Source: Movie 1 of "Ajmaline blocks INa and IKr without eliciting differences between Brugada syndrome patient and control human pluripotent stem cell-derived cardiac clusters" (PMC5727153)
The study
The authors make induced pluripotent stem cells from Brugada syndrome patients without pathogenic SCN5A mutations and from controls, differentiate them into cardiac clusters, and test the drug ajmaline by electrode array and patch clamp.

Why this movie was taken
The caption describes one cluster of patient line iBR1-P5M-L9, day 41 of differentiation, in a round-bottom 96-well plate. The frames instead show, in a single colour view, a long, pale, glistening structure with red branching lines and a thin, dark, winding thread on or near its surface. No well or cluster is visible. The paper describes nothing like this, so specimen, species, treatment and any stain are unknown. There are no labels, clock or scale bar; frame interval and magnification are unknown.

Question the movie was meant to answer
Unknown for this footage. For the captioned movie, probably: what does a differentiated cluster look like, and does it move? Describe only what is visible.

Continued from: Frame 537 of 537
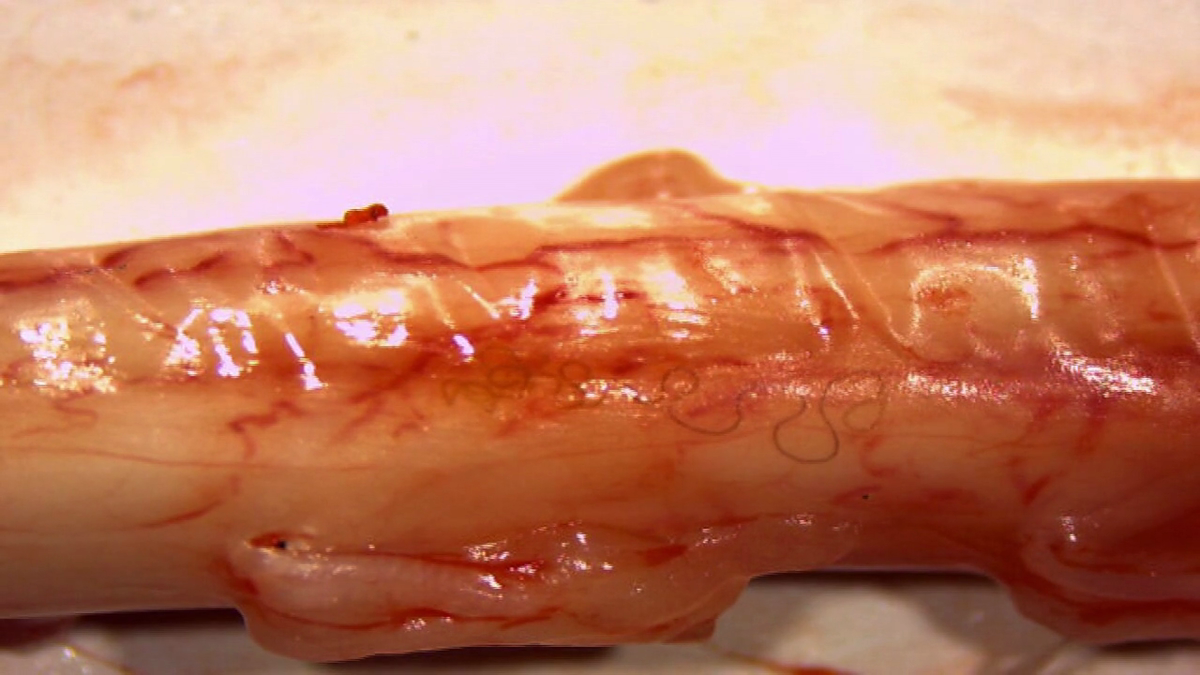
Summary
A living worm, most likely a nematode, writhes on or just beneath the surface of a passive, vascularised organ or cord. Nematodes generally bend by shortening longitudinal muscle on one side against a pressurised body cavity; opposing contractions probably reshape this worm too. By frame 57 its outer bends had opened, and a hairpin beside the yellow-brown patch had crossed a seam onto the neighbouring face. That hairpin opened into a stalked loop by 125 and was drawn back by 261. The middle nearly closed into a ring by 193, unrolled by 261 and tightened again by 329, when the outer loop became a teardrop. Between 329 and 397 a long bend in the patch straightened and left, a new U formed in the middle, and more body appeared at the outer end. From 397 the pale outer loop moved back by about 13 body widths while new bends appeared in the patch. The worm thus probably slid outward and then partly back. By 537 the middle had curled into a ring and a teardrop had re-formed, without clear net travel. Host vessels and strands kept their layout through slight drift. With no frame interval or scale bar, speeds and true sizes remain unknown.

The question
The footage does not answer the probable captioned question at all: no cardiac cluster, well or beating appears in any frame, so it says nothing about Brugada syndrome or ajmaline. This agrees with the warning that the file is probably misplaced. The question this footage was made for is unknown. If it was whether the thread is alive, the answer is clearly yes. Frames 1 and 57 show self-generated bending against a stable vessel pattern; the ring closing by 193 and opening by 261, and the teardrop at 329 that opens and re-forms by 537, show it is reversible. Species, host, organ and treatment remain unanswered.

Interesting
1. The worm bends at several places without a clear body-long wave, yet body length seems to pass outward until about 397 and then back. It may be confined in a loose space, or lack the traction to crawl. I am confident of the local bending, moderately confident of the sliding, and unsure of the cause. Tracking marks on the body, then freeing the worm into fluid, would test this.

2. Active body lies within the yellow-brown patch, clearest from 346 to 497, and several strands overlap there, so a second worm is possible. The patch could be old blood, inflammation or worm products, or simply local tissue colour. I am fairly confident that worm lies there, but unsure what the patch is. Histology with iron and immune-cell stains, and careful dissection to count the worms, would help.

3. Oblique strands and side lobes could be rootlets and ganglia of a spinal cord. Similar scenes are published: moving adult Gurltia paralysans were seen under a dissecting microscope in meningeal vessels near the dorsal rootlets of a cat's lumbar cord (PMC10834738), and Angiostrongylus cantonensis was found in the subarachnoid space of hedgehogs (PMC6702795). The wide loops here cross vessels and a seam, which fits a space under a membrane better than a narrow vein. My confidence is moderate for spinal cord and low for any species. Cross-sections would identify the organ and depth; worm anatomy and DNA sequencing would identify the species.

